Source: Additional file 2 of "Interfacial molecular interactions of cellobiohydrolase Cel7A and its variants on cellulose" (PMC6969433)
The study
The authors image single molecules of the cellulose-degrading enzyme Cel7A from the fungus Trichoderma reesei to measure how long it stays bound to cellulose. They compare wild type, a catalytically deficient mutant (E212Q), and versions of each cut down to the catalytic domain.

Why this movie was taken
It is the example for intact wild-type enzyme. No cells are present: purified enzyme is added to acid-treated algal cellulose fibrils settled on hydrophobic, BSA-treated glass, in oxygen-scavenging buffer that slows dye bleaching and reduces blinking. One panel, Cy5 channel, TIRF microscopy (only about 100 nm above the glass is lit). Spots are individual Cy5-labelled enzymes; the cellulose itself has no label in this channel. A spot can disappear by unbinding or by bleaching. Recorded at 1 frame per second, playback stated as 20 fps; field 56 × 56 µm. The file has 2500 frames but only about 500 distinct ones, so the real time per file frame is unsure.

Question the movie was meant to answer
Where do intact wild-type enzymes bind, how long do they stay, and do they move?

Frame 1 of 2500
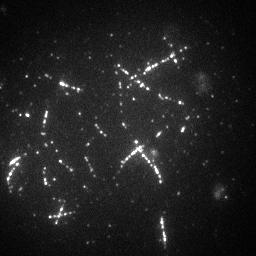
Cel7A, the main cellulose-degrading enzyme secreted by *Trichoderma reesei*, has already settled on the cellulose at this first frame. Its Cy5-labelled molecules line up in beaded rows that trace otherwise invisible fibrils, some straight, some curved, several crossing. Intact Cel7A has a small carbohydrate-binding module that holds the crystal surface and a flexible linker to a catalytic domain with a long tunnel. From other work, the tunnel threads a single chain from its reducing end and cuts off cellobiose repeatedly as the enzyme advances, at nanometres per second on algal cellulose. Leaving requires releasing that chain, so engaged enzymes can stay a long time.

Spacing along the rows is uneven: some stretches hold separate spots, while others, including a few crossings, merge into bright segments. Several enzymes probably sit there within one diffraction-limited distance, perhaps where fibrils bundle. Scattered single spots away from the rows could be enzymes on short fragments or stuck to the glass despite the BSA. Dim illumination toward the field edges makes sparse binding there hard to judge.

One frame cannot separate threaded from merely adsorbed enzymes. The movie will test how long each spot lasts and whether it moves, with bleaching competing with unbinding.

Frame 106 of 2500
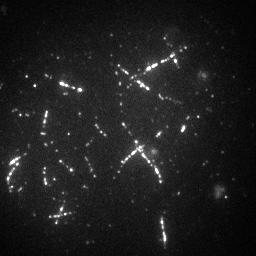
Most Cel7A molecules stay put over this interval while a minority turn over. The densely occupied crossing and curved fibrils keep almost the same beaded pattern, as expected if many enzymes are held by a threaded chain, although a tight carbohydrate-binding module could also hold them.

Exchange shows best at sparser sites. The bright spot at the far end of the thin fibril beyond the upper crossing weakens and is nearly gone, and an isolated spot below that crossing disappears; each could be unbinding or bleaching. Gains are clearer, because bleaching cannot make a new spot: the end of the short fibril to the left brightens and stays bright, and faint spots fill the gap leading to the lower crossing. Enzyme is therefore probably still arriving from solution, though dye recovery from a dark state could mimic some arrivals.

I see no convincing sliding along a fibril. File frames appear to be one second apart, so about 105 s have passed. On bacterial cellulose, Cel7A runs average 3.2 nm/s for about 20 s and cover only 39 nm (PMC8390518), well below one spot's width, so stationary-looking enzymes may still be processive.

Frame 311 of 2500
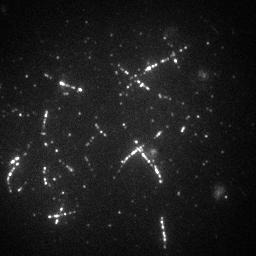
Cel7A leaves or goes dark somewhat faster than it is replaced on several fibrils, while the lower crossing and curved fibril hold most of their bound enzyme. Merged segments thin into separate spots on the bottom fibril and the upper crossing's long arm, and the cluster near that arm's far end drops in one step midway and stays dim. The gap above the lower crossing also empties, its arrivals having stayed about 90 s. That is close to the 89 s average for Cel7A held without moving on bacterial cellulose (PMC8390518), so an ordinary static stay fits, though bleaching would look the same.

Binding continues: a new spot to the right of the lower crossing appears midway and persists, and a site below the upper crossing brightens. The far end of the thin fibril, nearly dark before, lights up again and then fades, either a second enzyme using a favourable site or one dye blinking. An isolated site below the short left fibril also starts to flash over a steady dim level.

Long-lived spots keep their places, with no resolvable sliding. Stalling behind obstacles is possible, but so is stepping too slow to see.

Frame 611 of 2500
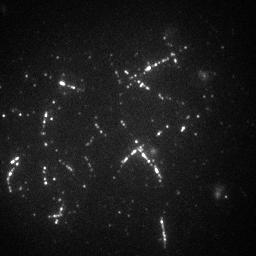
Cel7A occupancy is still turning over while the lower crossing and the curved fibril keep most of their bound enzyme, and one enzyme may have changed place. On an arm of the small lower-left crossing, a bright spot that had stayed fixed is replaced, within about 5 s, by one about 0.4 µm farther along the same arm. The new spot is at first dimmer, lasts about 95 s and then vanishes. Nearby spots hold still, so the fibril did not shift. At about 3 nm/s (PMC8390518) this distance would take about two minutes, so a slip, release with rebinding nearby, or a different enzyme landing fits better than processive stepping.

The far end of the short left fibril stays bright and then drops abruptly to a faint remnant. That step fits enzyme releasing or dye bleaching; gradual digestion would not remove signal so suddenly.

The isolated site below that fibril, already flashing before, lights in longer bursts and falls back to its dim level, more like a changing dye than one short visit. About 20 s later another enzyme binds nearby and stays. Above the lower crossing, a second spot settles beside an existing one, and both persist.

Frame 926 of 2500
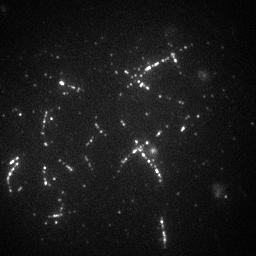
Cel7A is now being lost from the densely occupied lower crossing too, even as new molecules bind beside it. The crossing's left arm dims, and the merged segment on its right arm thins into separate spots. This could be release of long-held enzymes, or dye bleaching that leaves dark enzymes in place. A spot just above the crossing point brightens early and remains, so a binding site is still available there.

Sites also refill. The far end of the short left fibril, left faint by the abrupt drop, partly recovers and stays lit; a second enzyme probably bound there, though dye recovery is possible. The outer end of a small fibril left of the lower crossing shows a briefer visit, bright midway for about 40 s and then faint.

An isolated spot that had just appeared below the short fibril is gone 5 s later, too brief to suggest firm engagement. The flashing site about 1.5 µm away brightens only about 10 s after that and had been dimly lit all along, so a hop between them is unlikely. Persistent spots still show no resolvable sliding.

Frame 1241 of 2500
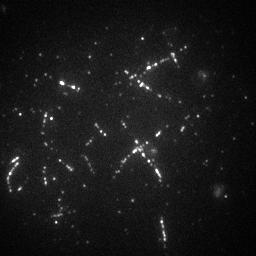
Cel7A keeps exchanging at the same fibril sites, and the losses noted last time are partly made good. The left arm of the lower crossing regains enzyme toward its outer end, so its earlier dimming was not lasting loss of cellulose or binding sites. The middle of the short left fibril strengthens and ends as a bright compact spot beside the steady bright end, probably from one or more new arrivals. Upper-crossing sites also brighten, while the small lower-left crossing thins and fades, through release or bleaching.

Some sites light up repeatedly. An isolated spot between the two main crossings brightens, falls to a dim level without going out, recovers, and then loses everything in one step. One molecule whose dye changes brightness explains that more simply than separate visits. The outer end of the small fibril left of the lower crossing, which hosted a brief visit before, shows only second-long flashes late on; repeat contact or a blinking dye could explain those. New isolated spots away from visible fibrils may be enzymes on short fragments or glass. Persistent enzymes still show no resolvable sliding.

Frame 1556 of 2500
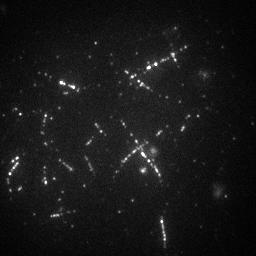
Cel7A continues to exchange, but the lower crossing ends with less labelled enzyme: its centre thins and the merged stretch on the right arm resolves into separate spots. At the upper crossing it is the shorter arm that changes. A spot where it continues as the thin fibril goes out about midway through the first half; the arm's outer end brightens at about the same time, then loses most of that signal, while the long arm is steady. Bleaching or release could explain the losses.

Dwell times still vary widely. The last flash at the outer end of the small fibril left of the lower crossing is over at once, whereas a neighbouring small fibril gains signal early and keeps it. The bright isolated spot beside the long left fibril drops to a dim remnant, suggesting that one of several dyes was lost. A late arrival occupies the gap above the lower crossing.

A broad bright body lands between that crossing's lower arms early and stays. It is too large for a single focused enzyme, so it is probably an enzyme aggregate or enzyme-coated debris, and it should not count as a binding event. Persistent enzymes show no resolvable sliding.

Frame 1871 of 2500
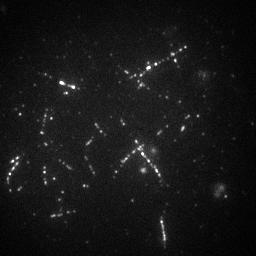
Cel7A redistributes among existing sites rather than simply disappearing. On the upper crossing, the shorter arm loses much of its labelled enzyme, while a spot appears where the long arm nears the crossing, midway through the interval, and then flickers on and off. A site near the long arm's outer end, dim since early in the recording, brightens for most of the interval, so that stretch still offers binding sites.

Behaviour at single sites remains mixed. The late arrival in the gap above the lower crossing soon vanishes. The isolated site near the long left fibril that had long flashed over a dim level brightens once more for about a minute, then loses both bright and dim signal in one step, as expected if a single enzyme, or a small cluster leaving together, had been there throughout. One end of the small fibril left of the lower crossing gives a single flash, and its other end weakens. In contrast, a spot beside the short left fibril becomes compact and persists, and the left arm's outer end regains enzyme.

Neighbouring gains and losses show no stepwise track connecting them, so independent exchange is simpler than sliding. The broad bodies persist, consistent with aggregates.

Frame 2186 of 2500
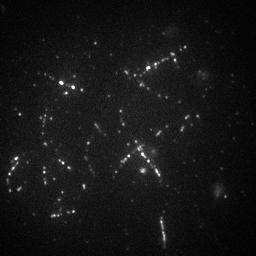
Cel7A again trades enzymes along the same fibrils, with little net change in where it binds. On the small fibril beyond the lower crossing's left arm, a mid-fibril enzyme appears early, the fibril's end lights about 50 s later, and the middle then goes dark. That looks like a hop of about 1.8 µm, but for several seconds both sites are lit together, so two molecules are involved. The middle site relights later while the end stays occupied.

Long stays continue beside short ones. A molecule binds at the far end of the short left fibril, the place that lost its bright signal much earlier, and persists, so that site can still take enzyme. Another, just off the same fibril, stays only a little over a minute. The fibril left of the lower crossing gradually shrinks from a merged segment to one compact spot, probably losing several enzymes or their dyes one by one. The flickering spot near the upper crossing goes out early, and a neighbour at the crossing point drops in one step. Fresh spots appear around the gap above the lower crossing only at the end, so their dwell times are unknown.

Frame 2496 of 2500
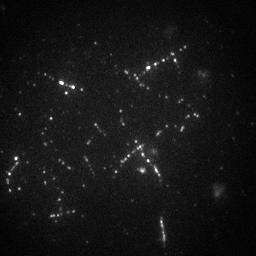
Cel7A is still exchanging on the same fibrils as the movie ends, and the fresh spots left open last time now resolve. The two flanking the gap above the lower crossing fade within seconds, probably enzymes that never threaded a chain; one beside the crossing point flickers, while the one higher up, toward the upper crossing, stays to the end. A second spot beside an isolated one below the left-hand fibrils also leaves at once, and the original remains.

Longer stays begin too. One enzyme binds on the upper crossing's long arm and stays bright to the end. Another site lights near that crossing's junction and persists with flicker, while a neighbour where the long arm begins brightens only briefly. The curved fibril thins from merged segments to separate spots, and the upper part of the long left fibril loses enzyme; release or bleaching fits both.

Across the movie, binding keeps returning to the same rows, with stays from about a second to nearly the whole recording. I see no steady sliding; the 0.4 µm displacement on the small lower-left crossing was abrupt. Slow processive movement remains possible, and the longest-lit sites may hold several enzymes or successive visitors.

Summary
Intact Cel7A docks on crystalline cellulose through its carbohydrate-binding module and its catalytic domain. From other work, its tunnel threads one chain and releases cellobiose as it advances. At frame 1, Cy5-labelled enzymes already mark straight, curved and crossing fibrils as beaded rows. By frames 106–311, many remain in place while sparser sites gain and lose enzyme. Between frames 311 and 611, the far end of the short left fibril drops in one step, and a spot on the small lower-left crossing is displaced abruptly by about 0.4 µm. By frame 1241 the lower crossing's left arm regains enzyme, and by frame 1871 the upper crossing's shorter arm has thinned. Exchange continues to frame 2496, although the curved and long left fibrils now carry fewer labelled enzymes. About half of the 193 spots resolved at the start are still occupied at the end. New spots show that binding continues, but losses combine unbinding with bleaching. The rows keep their layout, so no gross fibril loss is evident. A numbered close-up from the same paper (Additional file 10) is a crop of this recording and shows that successive file frames are different images, so at one frame per second the record spans about 2,500 s rather than 500 s.

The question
The movie answers this partly. Binding sites are clearest: enzymes occupy the same fibril rows throughout, with some isolated spots of uncertain substrate. Stays range from about a second (around frame 611) through about 90 s (the gap above the lower crossing) to sites lit nearly throughout, but bleaching, blinking, overlap and replacement prevent true dwell times being read by eye.

Steady movement is not resolved. Among 72 sites lit throughout, the median net displacement after removing shared drift is about 40 nm, and 3 nm/s sustained for 2,500 s would carry an enzyme several micrometres. Short runs remain possible: on bacterial cellulose only 10% of Cel7A molecules moved, in runs averaging 39 nm (PMC8390518). Sudden loss beside sudden gain, as a hop would give, is no commoner than chance pairing predicts. The displacement near frame 426 is the best candidate for lateral movement. The authors present it as lateral translation, but label that close-up as the catalytic domain alone, which conflicts with this movie's label as intact enzyme.

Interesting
Some sites stay occupied and nearly fixed throughout, including the bright end of the short left fibril. They could hold stalled, tightly adsorbed or successive enzymes. Persistence is clear, its cause is not. In one movie of the catalytically deficient E212Q enzyme, about two thirds of the starting sites are still occupied at the end, so prolonged occupancy does not seem to require normal catalysis. Illumination and labelling may differ between movies; bleaching-step counts under matched light would help.

The abrupt displacement covers about 0.4 µm in about 5 s, far too fast for stepping at about 3 nm/s. Rapid jumps have been seen for Cel7A and read as release and rebinding, averaging about 49 nm (PMC8390518); a second enzyme could also explain this one. Two-colour labelling would tell one molecule from two.

Certain places refill after darkening, notably the far end of the short left fibril, which loses its signal near frame 441 and gains a lasting spot near frame 1921. They may expose chain ends or defects. I am moderately confident of reuse, less so of preference, because blinking is common here: one isolated site flashed over a dim level for some 1,700 frames before losing everything in one step. Testing arrivals against random binding along each fibril, with reducing ends labelled, would help.

